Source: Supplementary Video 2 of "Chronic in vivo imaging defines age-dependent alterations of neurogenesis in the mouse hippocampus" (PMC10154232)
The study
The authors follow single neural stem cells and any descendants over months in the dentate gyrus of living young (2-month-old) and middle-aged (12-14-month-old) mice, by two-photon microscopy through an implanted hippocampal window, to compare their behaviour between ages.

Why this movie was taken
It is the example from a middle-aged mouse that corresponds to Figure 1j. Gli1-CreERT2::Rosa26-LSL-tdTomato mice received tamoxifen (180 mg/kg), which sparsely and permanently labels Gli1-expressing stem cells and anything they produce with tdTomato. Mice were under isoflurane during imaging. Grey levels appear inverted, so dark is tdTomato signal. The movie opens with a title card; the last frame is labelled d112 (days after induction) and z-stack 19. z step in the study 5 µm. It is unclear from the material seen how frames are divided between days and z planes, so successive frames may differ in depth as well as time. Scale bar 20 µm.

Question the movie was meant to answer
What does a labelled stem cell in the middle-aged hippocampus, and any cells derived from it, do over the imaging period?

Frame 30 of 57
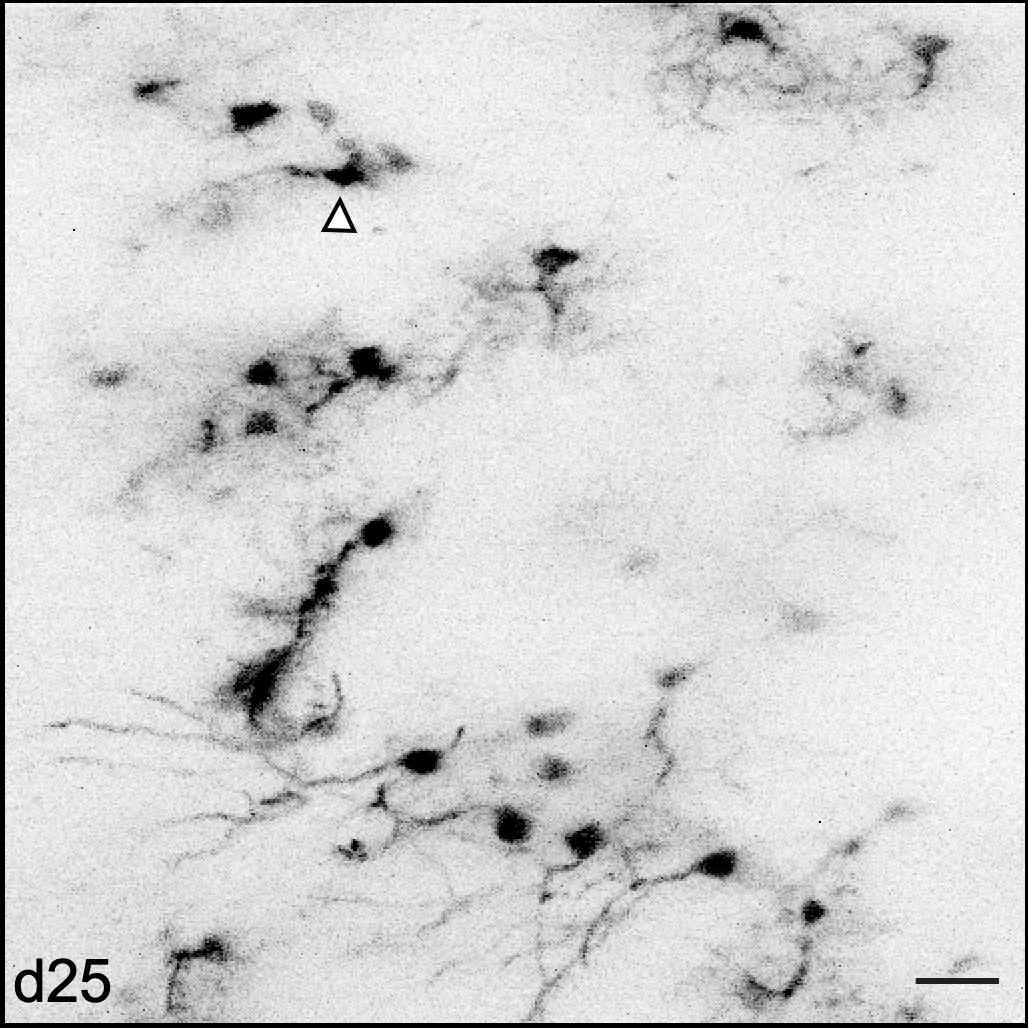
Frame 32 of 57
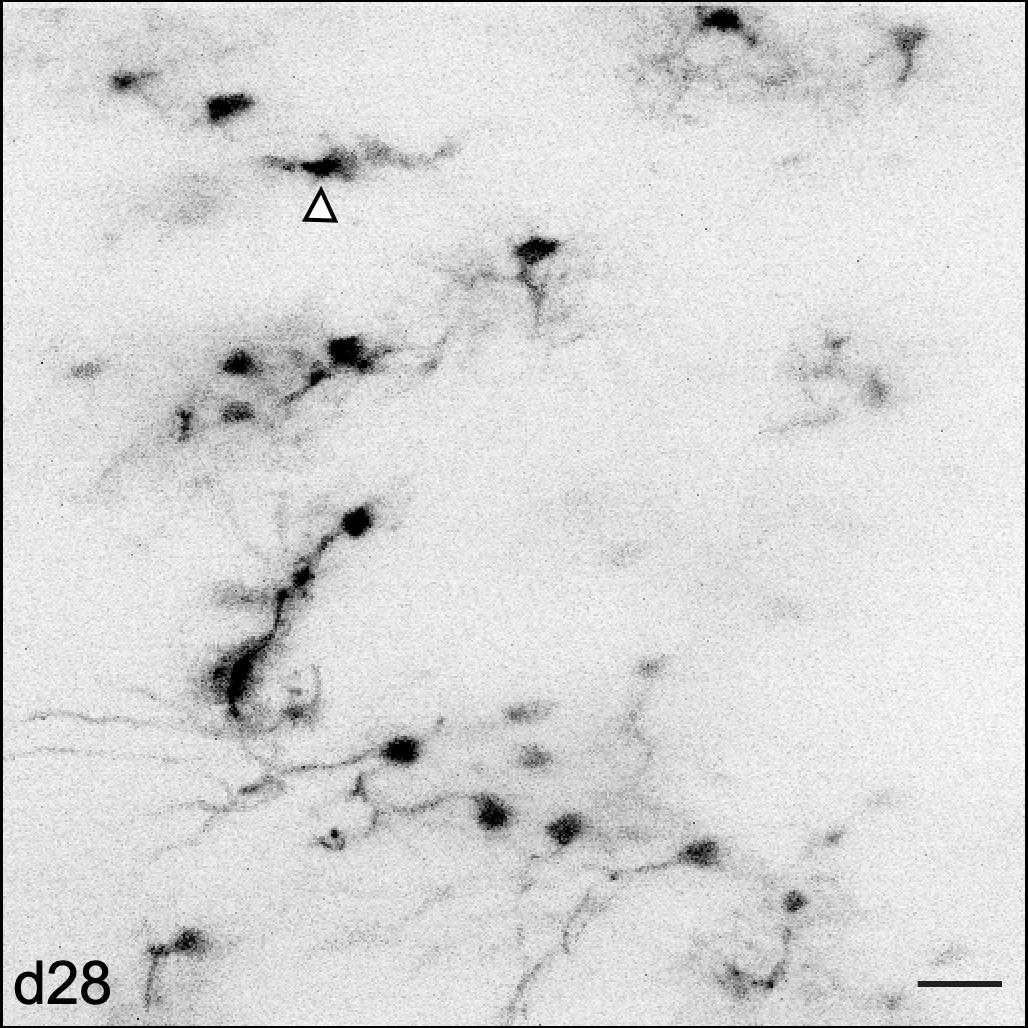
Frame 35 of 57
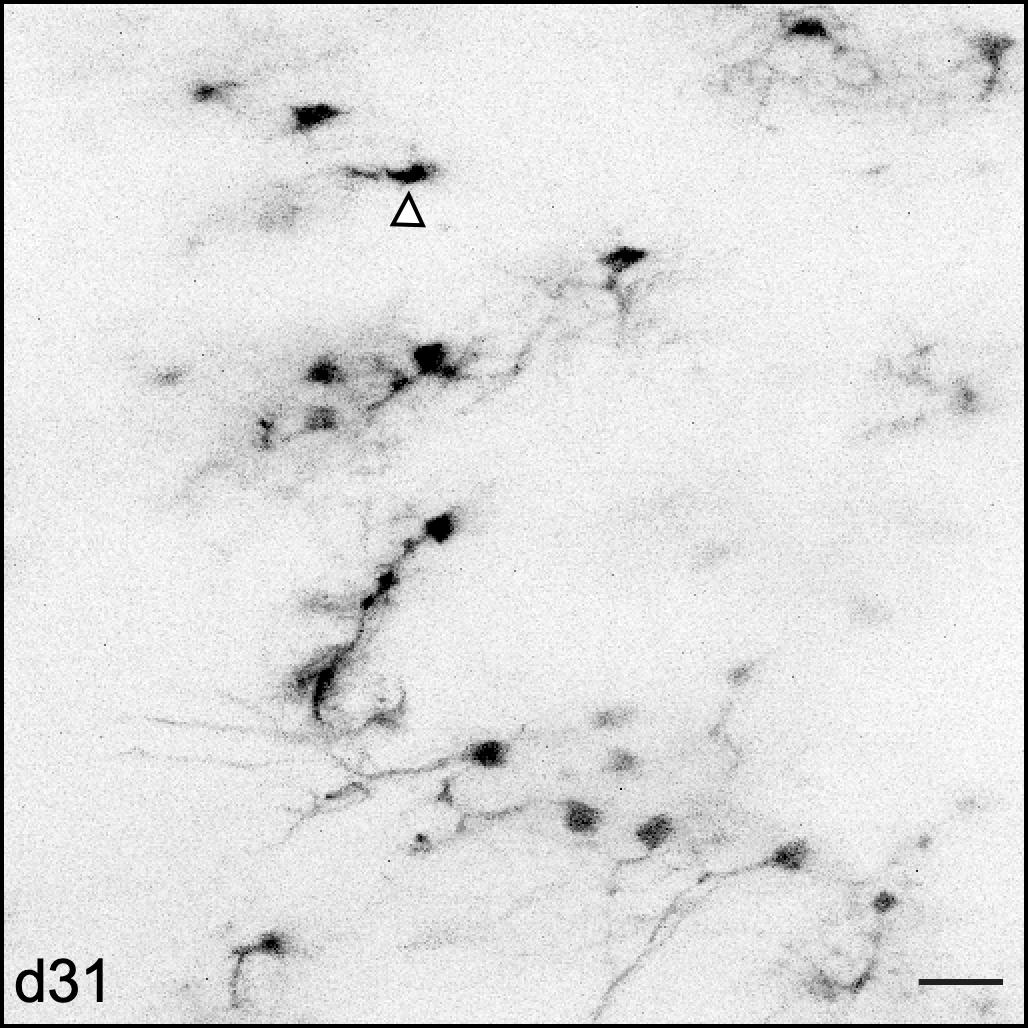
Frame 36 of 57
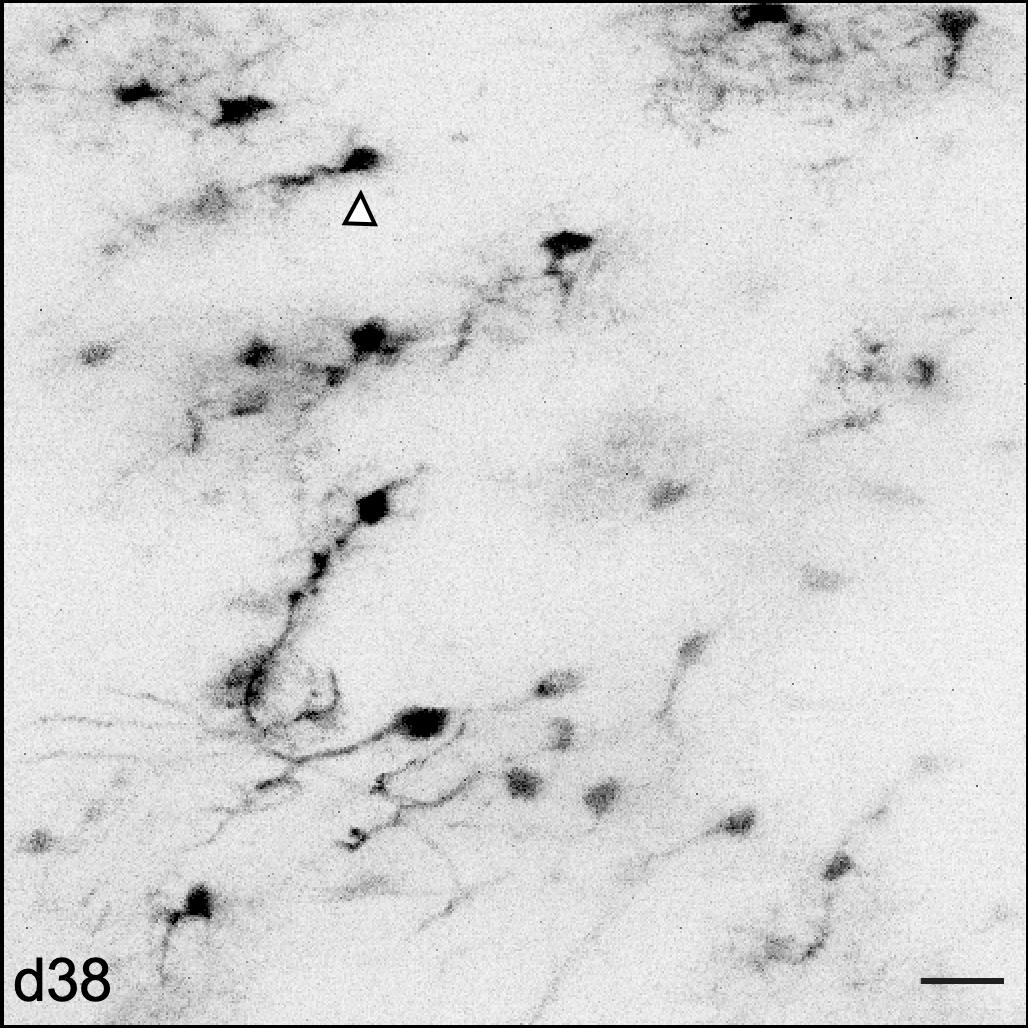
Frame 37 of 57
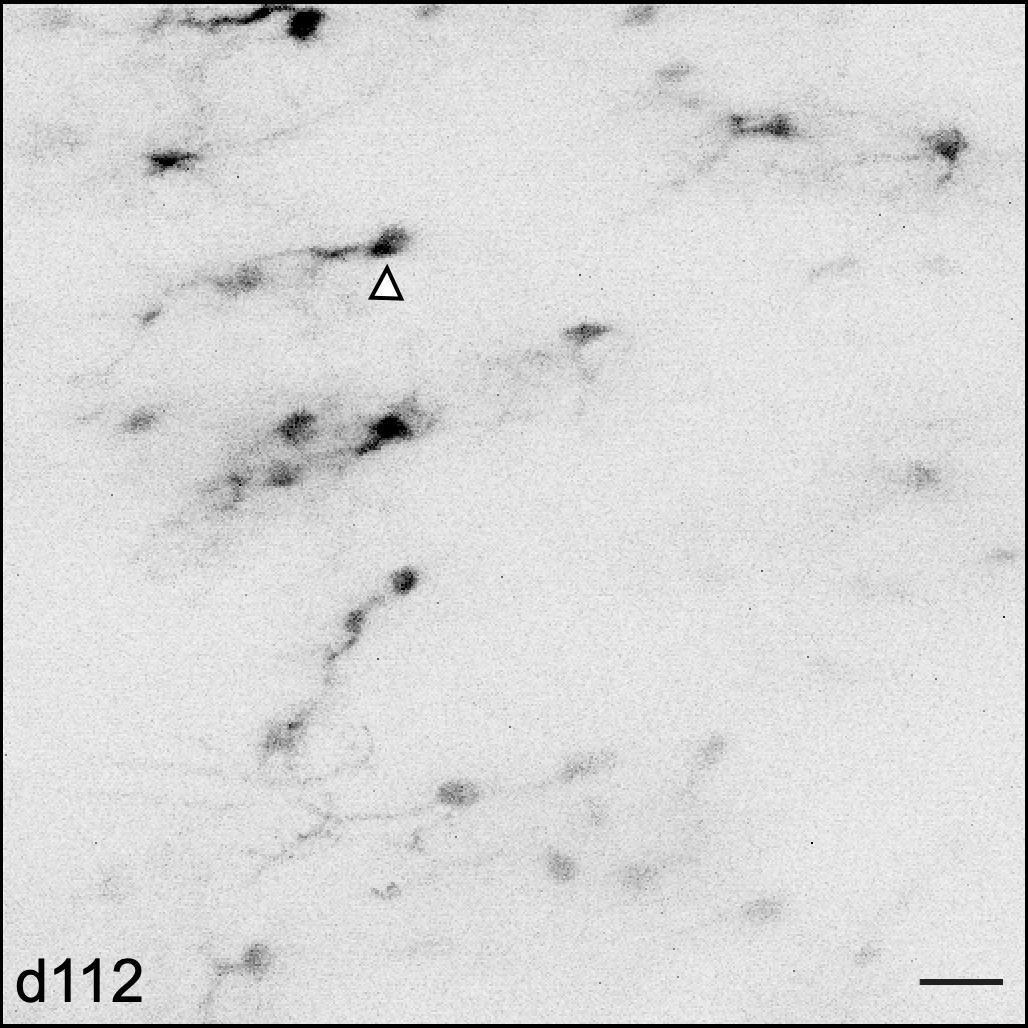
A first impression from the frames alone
The presumed daughter's remnants appear farther out along its process, not where its body was. Seen: on day 29 a pale body lies about 12 µm from the stem cell, with a thicker region about 27 µm out. On day 30 the 12 µm position is empty and two compact, strongly labelled spots lie about 23 and 36 µm out along the former path. By day 31 both are gone. Established: newborn hippocampal cells often die and microglia clear them quickly. Inference: simple collapse of one soma should leave debris at 12 µm. The progeny may have moved outward before dying, there may have been two cells, or a microglial process may have dragged the corpse. The pale body may also have been a withdrawn stem cell process, leaving detached beads.

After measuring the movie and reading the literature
Debris spots appear as several newborn cells die
Two bright spots seen for one day beside a labelled brain stem cell lie along the place where other young cells and their processes were the day before, and the authors' family tree of this clone already records deaths on that day.

What could not be tested comes first: there is no death marker, no labelled microglia, no depth information for days 29-31 and only daily imaging. Cause and mechanism are therefore untested. Everything below concerns one event, with two spots, in one clone.

The movie follows a marked stem cell in a middle-aged mouse. The first reader saw a pale body about 12 µm from it on day 29, and on day 30 two bright spots farther out instead, and asked why the remains were not where the body had been.

The spots are real. They lie 24.6 and 38.5 µm from the stem cell, stand about 50 times above noise, and are gone on day 31, while a neighbour keeps its signal.

The puzzle depends on there having been one body. On day 29 the signal has maxima at about 12, 25, 28, 38 and 44 µm, and 2 of 2 spots fall within 1.7 µm of one. This makes debris left roughly in place plausible, but it is not proof. The offsets exceed the alignment residual of 0.3-0.6 µm, and with so many maxima a chance match is not rare. The near spot covers only the upper part of the outer body. The far spot sits on a weak maximum, and its region gained signal, 1124 to 2678, so outward movement or gathering of material there is not excluded.

The paper agrees that several cells were present. Its tree for this clone has five newborn neurons on day 29, four coded dead on day 30 and the fifth on day 31. Fig. 1j prints the day 30 panel with both spots. Fig. 3d shows another lineage in which extended young cells become a row of four compact spots marked as dying, gone the next day. Methods score death from disappearance or debris. That most newborn hippocampal cells die and are rapidly engulfed is established.

Against a general rule, compact spots are visible on only 1 of the 5 dates on which deaths are coded in this clone, and in 0 of 3 other movies sampled. I could not find the neuron coded alive on day 30; it may be one of the spots.

Conclusion: an ordinary early cell death event, pictured and coded in the source paper. The first reader's 'two cells' option was in the right direction, dragging by microglia is not needed, and displacement is unsupported for the near spot and open for the far one. All that is new is a rough position measurement on one event.

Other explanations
Not exclusive of each other.
1. Outward movement before death, for the far spot: about 35-40%. For: signal gain there; 10.4 µm from the 28 µm maximum, against a mean migration of about 6 µm/day with a wide spread. Against: a weak maximum was already there on d29.
2. One cell breaking up along its process: about 10%. Against: several d29 maxima and the authors' count of five cells, though maxima are not proof of separate cells.
3. Stem-cell process retracting and leaving beads: about 5%. For: thin link on d28-29. Against: rounded bodies on d25-26 and the authors' lineage.
4. One spot is a live condensed neuron: about 10%. For: one neuron is coded alive on d30. Against: gone on d31, when that neuron is coded dead.
5. Microglial dragging: about 3%; not needed, untestable here.
6. Artefact or unrelated spots: under 3%; absent as compact spots on d28, d29 and d31, neighbours unchanged.

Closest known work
Nearest, opened: PMC10154232, the source. Same: this very event is pictured (Fig. 1j) and coded as deaths, and a similar row of debris is shown in Fig. 3d. Differs: debris position relative to the former bodies is not measured; that one measurement, on one event, is all that is left as new.
PMC7044727 (opened, passages): most newborn hippocampal cells die by apoptosis and are rapidly engulfed by microglia; does not in those passages address where remnants lie.
PMC4881984 and PMC3977558 (not opened; openings seen): microglial clearance in this niche.
Earlier lineage imaging by this group and in vivo corpse-clearance studies were searched for and not retrieved.

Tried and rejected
Gain or focus change: neighbour steady. Spots already present as compact objects: none on d28-29. Same pattern on other death dates in the clone: not seen on d19, d25, d26 or d31 by eye; a small faint dot near (358,215) recurs on several days and is unrelated. Beads in Video 3: nothing convincing by eye. Depth: z planes are given only for d19 and d112. My first draft called the 1.6-1.7 µm offsets 'within registration error'; the d29-d30 residual is smaller, so that is withdrawn.

